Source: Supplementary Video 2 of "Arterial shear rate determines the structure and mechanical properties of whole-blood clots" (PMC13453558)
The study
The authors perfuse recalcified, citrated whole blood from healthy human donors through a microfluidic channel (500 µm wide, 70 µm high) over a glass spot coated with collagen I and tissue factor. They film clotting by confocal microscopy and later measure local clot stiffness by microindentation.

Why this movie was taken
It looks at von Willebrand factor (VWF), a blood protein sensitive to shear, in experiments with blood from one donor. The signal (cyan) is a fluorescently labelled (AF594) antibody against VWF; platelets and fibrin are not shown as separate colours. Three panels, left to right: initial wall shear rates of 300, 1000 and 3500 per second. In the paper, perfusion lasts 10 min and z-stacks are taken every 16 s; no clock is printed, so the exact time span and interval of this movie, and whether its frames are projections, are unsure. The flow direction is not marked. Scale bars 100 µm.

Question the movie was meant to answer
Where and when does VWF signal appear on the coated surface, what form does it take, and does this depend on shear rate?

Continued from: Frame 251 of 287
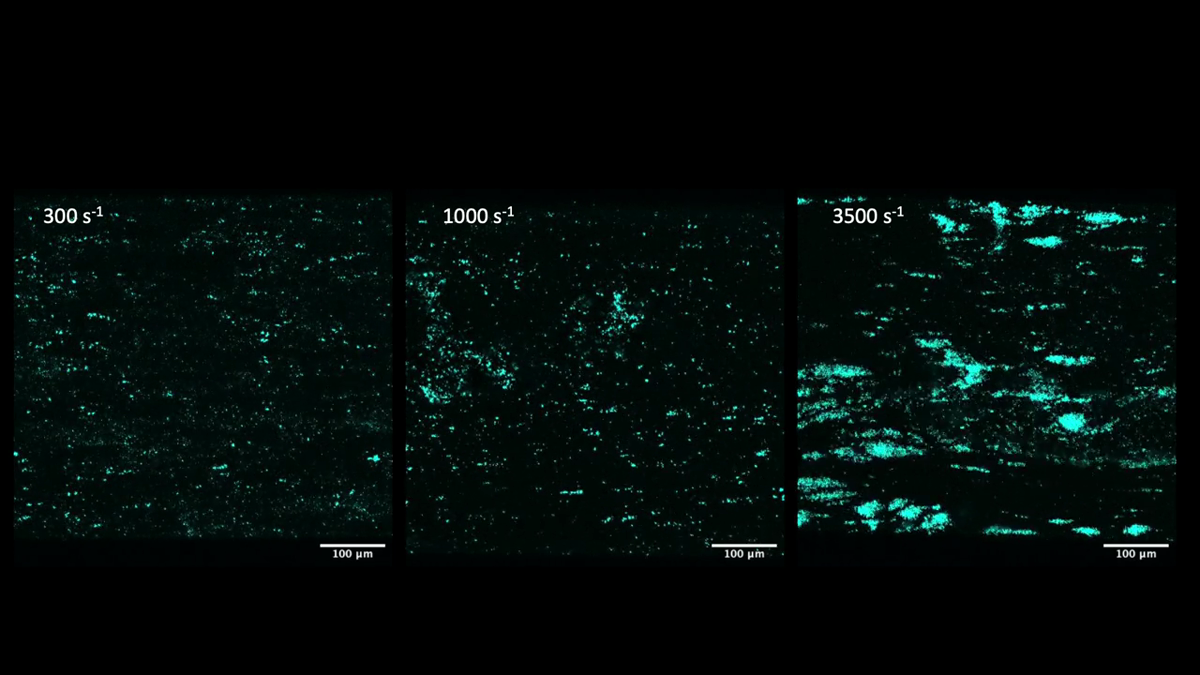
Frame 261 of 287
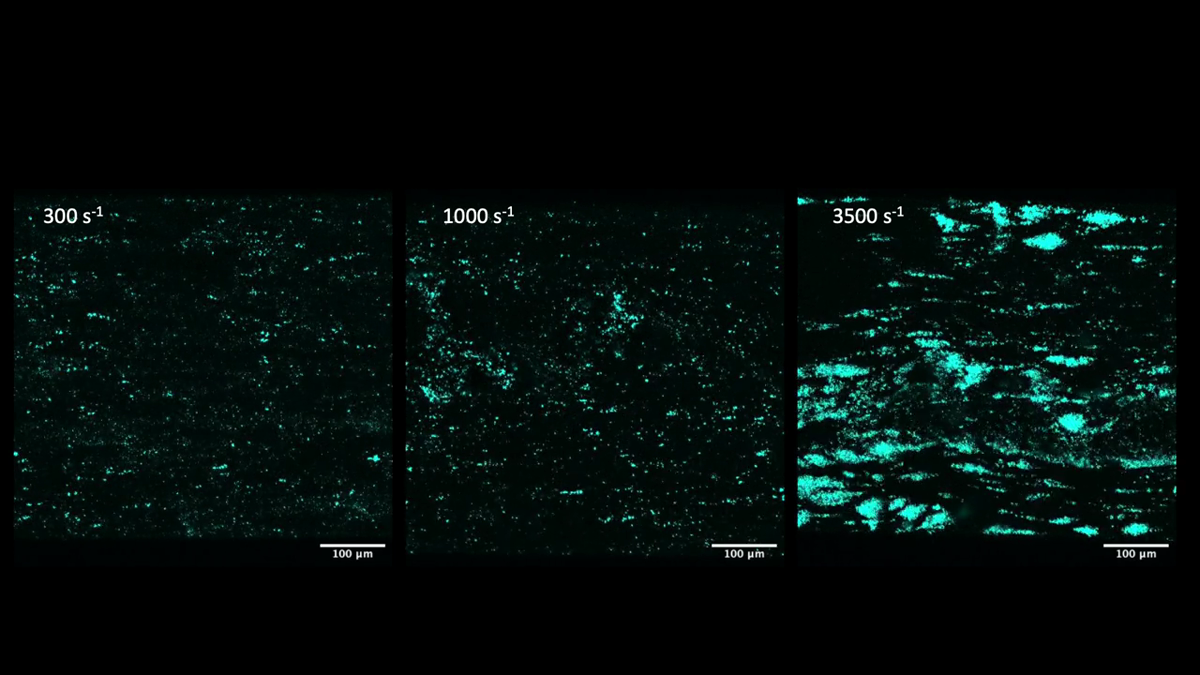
At 3500 s⁻¹, VWF now fills in lanes that had stayed bare, while the large aggregates hold their places. Fine puncta multiply among the rows upstream or downstream of the junction, and new short rows appear in the sparse lanes toward both walls, where the off-axis strand thickens. Firm anchoring plus new deposition fits aggregates being stabilised, perhaps by fibrin.

Beside the junction, a faint VWF arc forms around a dark, VWF-poor zone. An oblique band then builds along it, and nearby rows fan around it. An unlabelled clot body, perhaps fibrin with trapped cells, could divert flow and carry VWF mainly at its margin; poor antibody penetration or a body rising out of focus could look similar. This strengthens the flow-diversion idea.

VWF at 1000 s⁻¹ begins replaying its haze between clusters, while 300 s⁻¹ stays near its plateau. Within this run the fine puncta arose first at 300 s⁻¹, then at 3500 s⁻¹ and last at 1000 s⁻¹, all around the middle of the run or later. The order does not follow shear rate, so faster delivery by flow alone does not explain it. A coagulation trigger such as thrombin, with its own lag and unmatched blood arrival, would still fit.

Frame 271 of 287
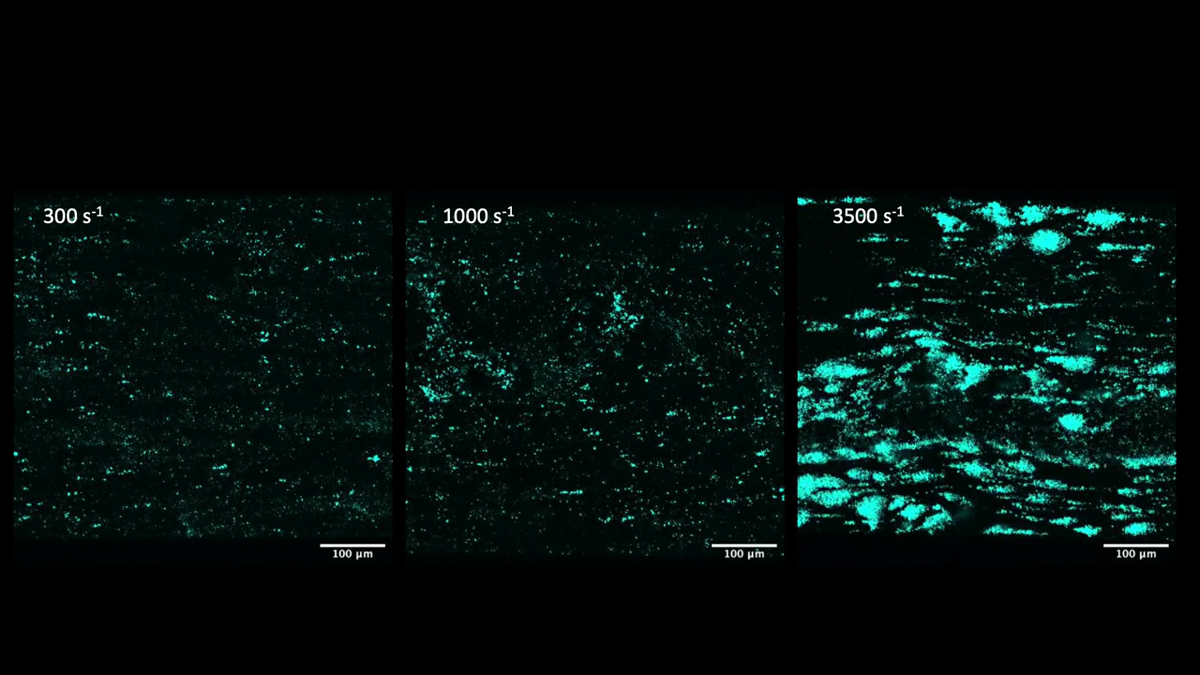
At 3500 s⁻¹, VWF capture is now concentrated in lanes beside a central zone that gains none and loses a little. Thin rows between this zone and one wall thicken steadily into spindles and gain neighbours, roughly tripling the area they cover, while new rows arch around the junction on the opposite side. The junction and the oval mass stay put, so this is new deposition onto anchored material.

Rows bowing apart on both sides of the VWF-poor zone strengthen the idea that an unlabelled clot body diverts blood around it. If perfusion holds the flow rate, the narrowed lanes would carry faster flow, probably stretching more VWF and delivering more platelets. Blurred, dim VWF within dark areas beside the junction suggests some clot rises above the focal plane, so these areas may not truly lack VWF. Near the opposite wall, one spindle has become larger and rounder, as a growing aggregate would.

VWF at 1000 s⁻¹ replays its thickening haze between clusters; at 300 s⁻¹ it stays near its plateau.

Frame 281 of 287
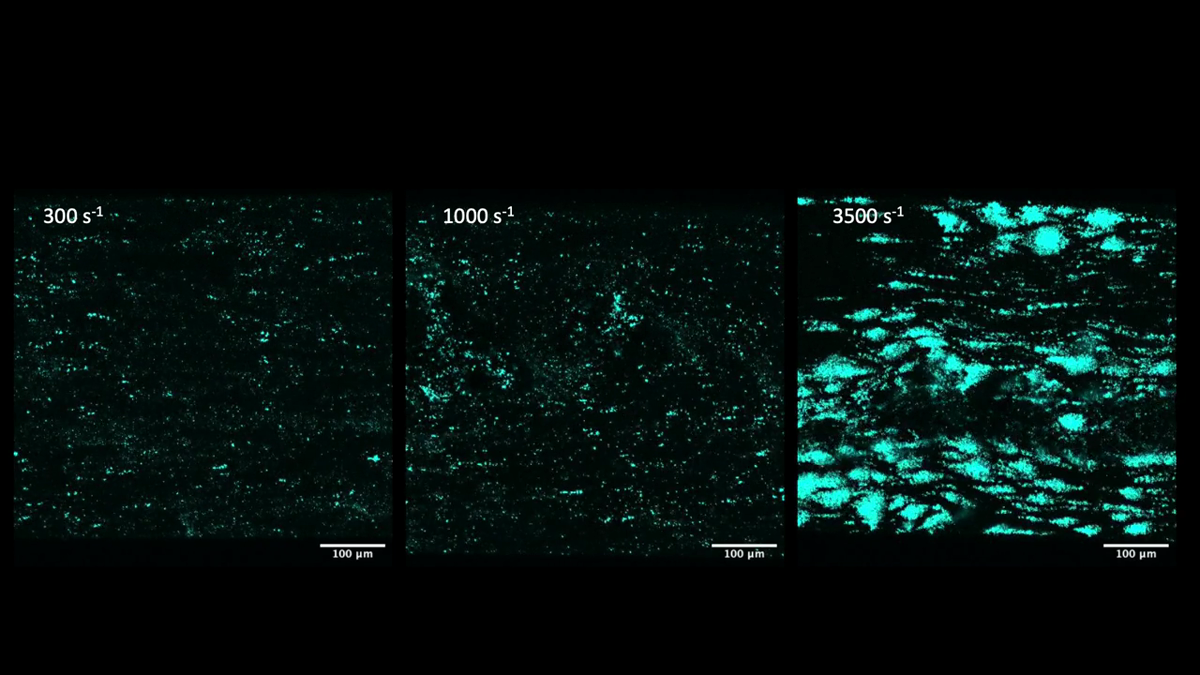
At 3500 s⁻¹, VWF deposition continues on anchored aggregates while the central VWF-poor zone expands. Spindles in the lane toward one wall thicken and begin to merge with their neighbours, and the large spindle on the other side of the zone gains a diffuse halo. The junction and the oval mass hold their places, so anchoring still resists drag.

At the zone's edges the trend reverses: a long thin row dims and blurs, a short row between the junction and the oval mass fades, and fine puncta beneath the junction become sparser. A growing unlabelled clot, perhaps fibrin with trapped cells, could be lifting VWF out of focus, covering it or blocking fresh supply. Erosion by faster flow could also remove it, but blurring and hazy signal nearby lean toward material leaving the focal plane. Loss of signal here therefore need not mean loss of VWF.

VWF at 1000 s⁻¹ replays its thickening haze; at 300 s⁻¹ it stays near its plateau.

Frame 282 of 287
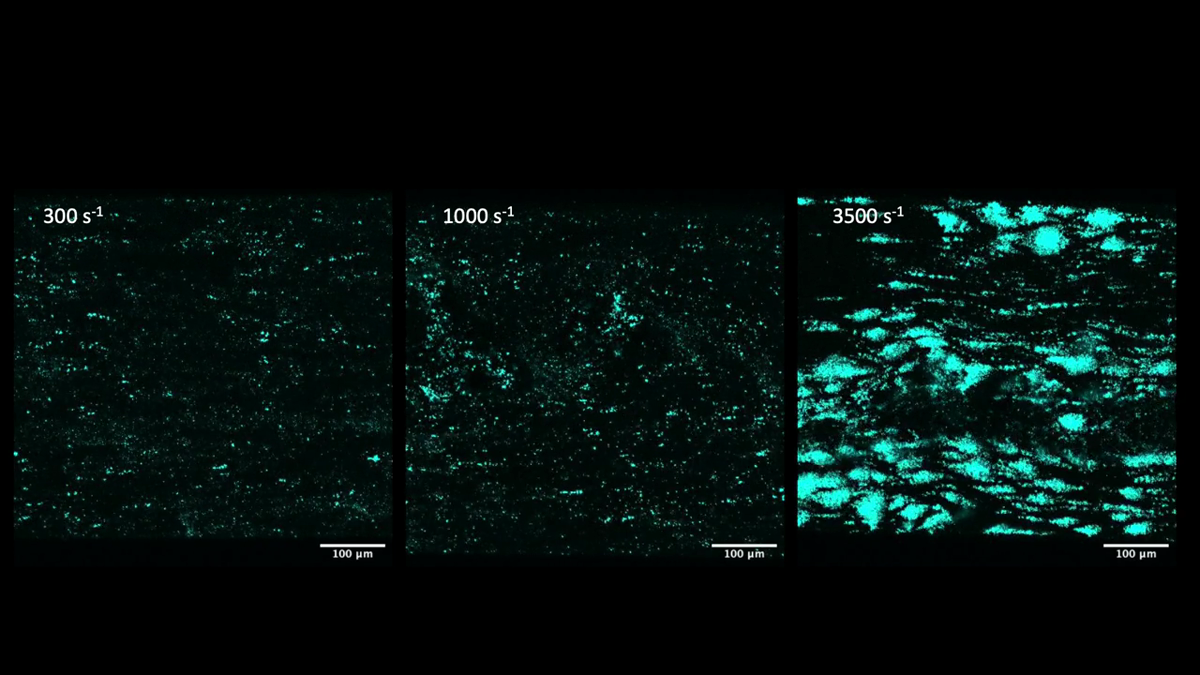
VWF did not visibly change at any of the three shear rates over this single-frame step. The two images match so closely, down to individual puncta in all three channels, that they are almost certainly the same recorded time point shown twice. The stillness therefore tests neither how firmly the 3500 s⁻¹ aggregates are anchored against drag nor whether the dimming at the edges of the central VWF-poor zone comes from covering, lifting out of focus or erosion. It also should not be taken as a sign that VWF deposition has stopped.

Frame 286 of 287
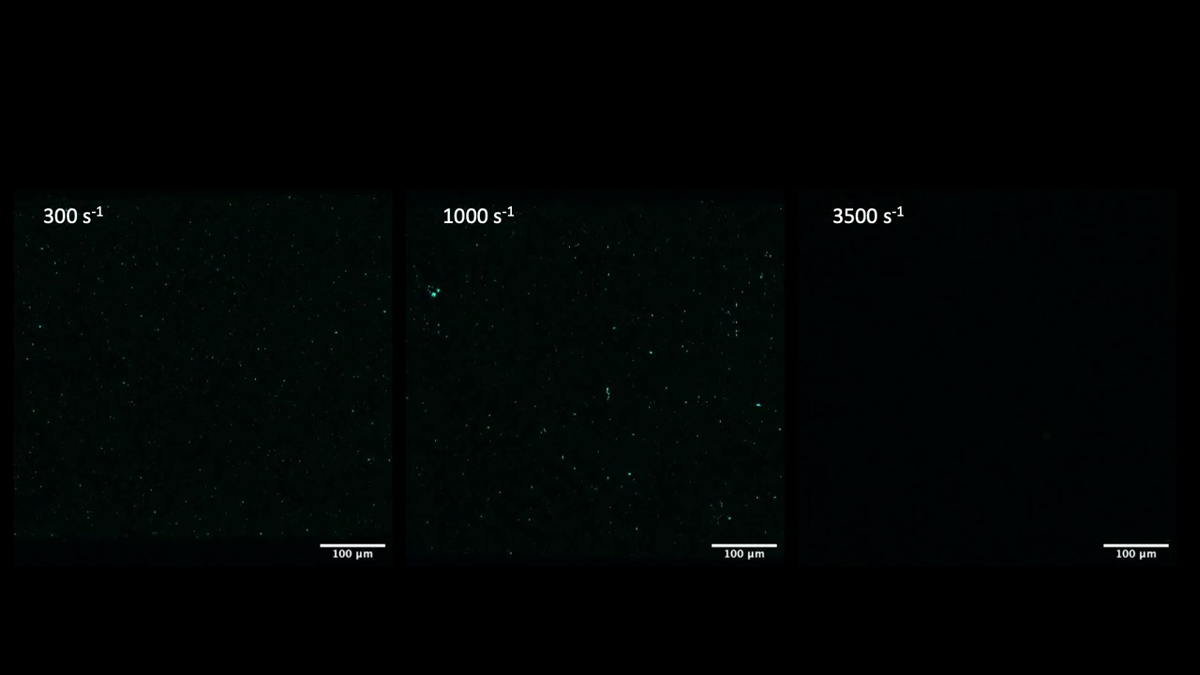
The clots did not wash away. VWF keeps the same arrangement at all three shear rates until it vanishes everywhere in one step, leaving the same sparse opening puncta at 300 and 1000 s⁻¹ and a nearly bare surface at 3500 s⁻¹. Three separate channels would not shed at once and return to their starting patterns, so the recordings have almost certainly restarted. The stillness beforehand fits a held final image, as suspected, and says nothing about whether deposition had stopped.

The end states are therefore the useful evidence: VWF finished as beaded rows and fine puncta at 300 s⁻¹, with irregular clusters added at 1000 s⁻¹, and as dense, flow-aligned spindles and masses at 3500 s⁻¹, where bright VWF covers about a quarter of the surface against 2% and 3–4% at the lower shears. The bare opening image at 3500 s⁻¹ lacks even diffuse VWF signal, so labelled blood had probably not arrived and starting deposits cannot be fairly compared. The contrast favours shear-driven capture, probably VWF unfolding and recruiting platelets. Support remains provisional: one donor, one field per shear, possibly different display settings, and no platelet or fibrin signal to identify VWF's source.

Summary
Collagen and tissue factor let blood capture VWF and platelets while starting coagulation. No clock is printed, so times are frame numbers; each run holds 19 distinct images, each shown for about five frames. The panels apparently restart, with frames 191–285 running all three together. At 300 s⁻¹, VWF first built beaded, probably flow-aligned rows (by frame 37), then fine puncta (by 76). At 1000 s⁻¹, irregular clusters grew as well (112–151), followed by a fine haze (by 186). At 3500 s⁻¹, VWF formed wall-side masses and strands by 217. Some aggregates slid or disappeared by 236; survivors thickened, and rows curved around a VWF-poor zone by 271. From other work, free VWF unfolds in simple shear only above about 5000 s⁻¹, but tethered VWF unfolds at lower rates (PMC11341749), so surface-captured VWF probably stretched and recruited more. Thrombin, α-granule release and fibrin may have driven the later fine deposition, but none was visible. The simultaneous clearing at 286 is almost certainly a restart, not clots washing away.

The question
Partly answered. VWF appeared across the surface as scattered beads, short rows and late fine puncta at 300 s⁻¹, with local irregular clusters added at 1000 s⁻¹, and as dense aligned strands, spindles and masses at 3500 s⁻¹, early near the probable side walls and then mid-field. Frames 217 and 271 show this best. By 281–285, bright VWF covers about 2%, 3–4% and 26% of the surface in order of shear, as displayed. Form and apparent amount therefore differ clearly with shear in these recordings. Absolute timing, reproducibility and cause remain open: one donor, one field per shear, and blood arrival, display settings and focus possibly unmatched. The blank 3500 s⁻¹ panel before 191 is not evidence, and its opening image lacks even diffuse VWF signal, so it probably precedes the labelled blood.

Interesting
First, coarse beads preceded fine VWF puncta at 300 and 1000 s⁻¹, and a similar haze came late at 3500 s⁻¹. Its onset (300 first, then 3500, then 1000) does not follow shear. The paper's separate platelet and fibrin movies show fibrin at 300 s⁻¹ also rising steeply after platelets have settled, near mid-run, so thrombin-driven secretion or fibrin binding is plausible. The sequence is fairly secure, the cause uncertain. Test with thrombin inhibition, fibrin and P-selectin labels, and VWF-deficient platelets.

Second, at 3500 s⁻¹ some aggregates moved or vanished between 217 and 236; one slid about 65 µm along the flow axis, then stopped and grew, and most later held. Anchoring may strengthen through fibrin or platelet contraction. I am confident of the movement and fairly confident of the loss, less of the mechanism. Test by blocking fibrin polymerisation or myosin II while tracking platelets and emboli.

Third, VWF rows bowed around a VWF-poor zone that itself lost signal (261–281). An unlabelled clot may divert flow and concentrate capture at its margins. The paper's separate 3500 s⁻¹ movie shows clot bodies 100–200 µm wide, rich in platelets and later fibrin, so such a body is plausible. The geometry is clear; the hidden clot here is a guess, since focus or poor antibody penetration could mimic it. Test with full z-stacks, fibrin and platelet labels, VWF prelabelled before perfusion, and tracer-bead velocimetry.

